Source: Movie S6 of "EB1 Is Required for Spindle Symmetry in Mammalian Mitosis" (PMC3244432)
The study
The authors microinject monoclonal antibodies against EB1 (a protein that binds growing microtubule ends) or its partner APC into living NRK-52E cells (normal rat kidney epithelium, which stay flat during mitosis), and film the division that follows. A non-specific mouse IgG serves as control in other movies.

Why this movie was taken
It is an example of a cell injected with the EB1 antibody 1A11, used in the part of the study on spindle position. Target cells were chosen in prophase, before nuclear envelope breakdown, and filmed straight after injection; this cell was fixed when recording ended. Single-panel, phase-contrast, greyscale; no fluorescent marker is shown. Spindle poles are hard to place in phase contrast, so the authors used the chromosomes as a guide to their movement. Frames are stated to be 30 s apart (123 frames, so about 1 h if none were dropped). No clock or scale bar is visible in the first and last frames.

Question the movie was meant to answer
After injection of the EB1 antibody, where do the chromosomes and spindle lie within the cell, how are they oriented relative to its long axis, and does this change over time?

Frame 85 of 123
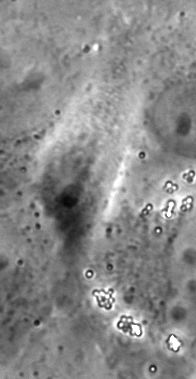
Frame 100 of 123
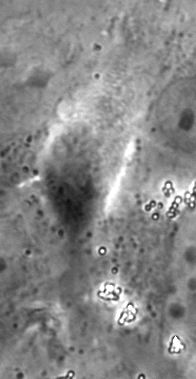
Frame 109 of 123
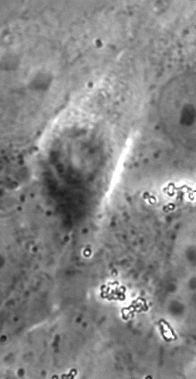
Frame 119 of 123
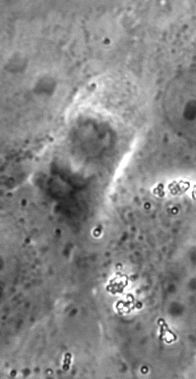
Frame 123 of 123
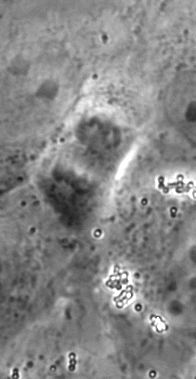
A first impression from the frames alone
Lopsided anaphase: the upper set does most of the travelling while the other stays against the organelle wedge. The frames show the upper set moving several times farther than the lower one, measured against the nearby interphase nucleus. The wedge tip does not retreat. Two explanations compete: weaker astral pulling at one pole, as EB1 block might cause, or mechanical braking by packed organelles. The authors report uneven separation in another 1A11 cell, while their control cell is less uneven. The cause is inference from one cell.

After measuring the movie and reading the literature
Lopsided chromosome separation, partly shared by a control
In one dividing rat kidney cell injected with an EB1 antibody, one probable chromosome set moved about two to five times farther than the other, depending on the measure, but the paper already reports such unevenness and its one trackable control movie is also uneven when measured the same way.

What cannot be tested comes first. This is one phase-contrast cell with no labelled poles, microtubules or chromosomes, so the cause of any unevenness, including EB1 block and organelle braking, is untested. The one test I could run on recentring did not clearly pass.

The unevenness itself is there, in 1 of 1 cell. From frame 109 to 123 the upper patch travels 21 px and the lower dark line 10 px. Along the line joining them the ratio is 0.20; by net distance it is 0.49 and by path length 0.51. Body edges give 0.36-0.77. The nearby interphase nucleus moves at most 0.6 px up to frame 122, so drift is excluded. 'Several times farther' is one end of the range, and by path length the cell does not reach the paper's severe class.

The lower set does not simply stay put. It stalls at frames 112-116, then matches the upper set's net motion (8.4 vs 8.1 px), largely sideways. The line between the sets turns from about 52° to 59° by frame 112.

The control does not isolate the antibody. Of four other movies opened, two could be tracked and both were uneven: the 1A11 cell S2 (0.49 axial, 0.58 path) and the control-IgG cell S1 (0.45 axial, 0.63 path), which its legend calls symmetrical. The S6 cell is the most uneven of the three by axial and path measures, but three cells cannot test the paper's population result: ratios under 0.5 in 38.5% of 1A11 cells and in no antibody control, with supporting cells in Figs S3F and 11E.

My leading reading, at 40%, is that the misaligned, off-centre spindle shifts and turns as it elongates; the authors describe this cell that way. Against it, the midpoint of the sets lies 8.1, 16.0 and 5.4 px below the cell's centroid at frames 109, 113 and 117 (outlines digitised by eye), not a steady approach. The authors' weak-pole model (25%) has no pole data in this cell. Tilt or misread phase features (25%) fit Fig 9 and the spread of my ratios. Braking by the wedge (10%) rests on contact; renewed motion, and an 11-frame pause in S2 without such a wedge, count against it.

Asymmetric anaphase after 1A11 is a headline of the source paper, and this cell is its Fig 5D. What is left is this cell's ratio and timing, and the caution that one example control is also uneven. Interest is low.

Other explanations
1. One pole has weaker astral pulling after EB1 block (the authors' model), about 25%. For, at population level: ratio <0.5 in 38.5% of 1A11 cells and none of 4U or APC-antibody cells; less mobile pole gives the daughter with fewer microtubules; 1A11+ALI 12-28 25% severe (Fig S3F); some EB1-C84 cells <0.5 (Fig 11E). Against here: 0 of 1 tubulin/pole measurements for this cell; the lower set resumes motion; path ratio 0.51; control S1 is 0.63 by path and 0.45 axially.

2. Organelle wedge brakes the lower set, about 10%. For: contact, and a stall at f112-116 (1 cell). Against: it later moves 8.4 px net with wedge texture moving too; in S2, without such a wedge, one set is static for 11 frames and then outruns the other, 22.7 vs 11.0 px. No force test.

3. Tilt, focus or misidentified phase features, about 25%. For: 70% of 1A11 metaphases (n = 10) had poles in different planes against 4% of controls (Fig 9); the ratio depends on the feature, 0.20-0.77. Against: upper body moves about 18 px with matches >=0.84 after f112. Tilt of this cell is untested.

These can act together.

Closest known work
PMC3244432 (source, opened): same antibody, same phenotype and this same cell. Left as new: only this cell's ratio and timing, and that the example control S1 is uneven by my tracker. PMC4536468 (opened in part): HeLa cells centre the metaphase plate within the spindle before anaphase; failure gives unequal daughters; differs because it concerns plate position in the spindle. Abstracts only: PMC12621997 (asymmetric segregation, C. elegans), PMC5048754 (ASK1-EB1, spindle position), PMC4169663 (anaphase NuMA/dynein may protect against misorientation). No match for organelle braking.

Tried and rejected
Global registration as reference: dominated by the moving cell and debris. Left neighbour nucleus: drifts. Upper trailing edge: moves downwards, so the grey body is not all chromosome. Wedge-tip fit: noisy. Tracking before f109: low match. Figure files are not readable by scripts, so outlines were digitised by eye; the recentring test was non-monotonic and recentring was cut from 55% to 40%. S7 and S8: sets too indistinct.

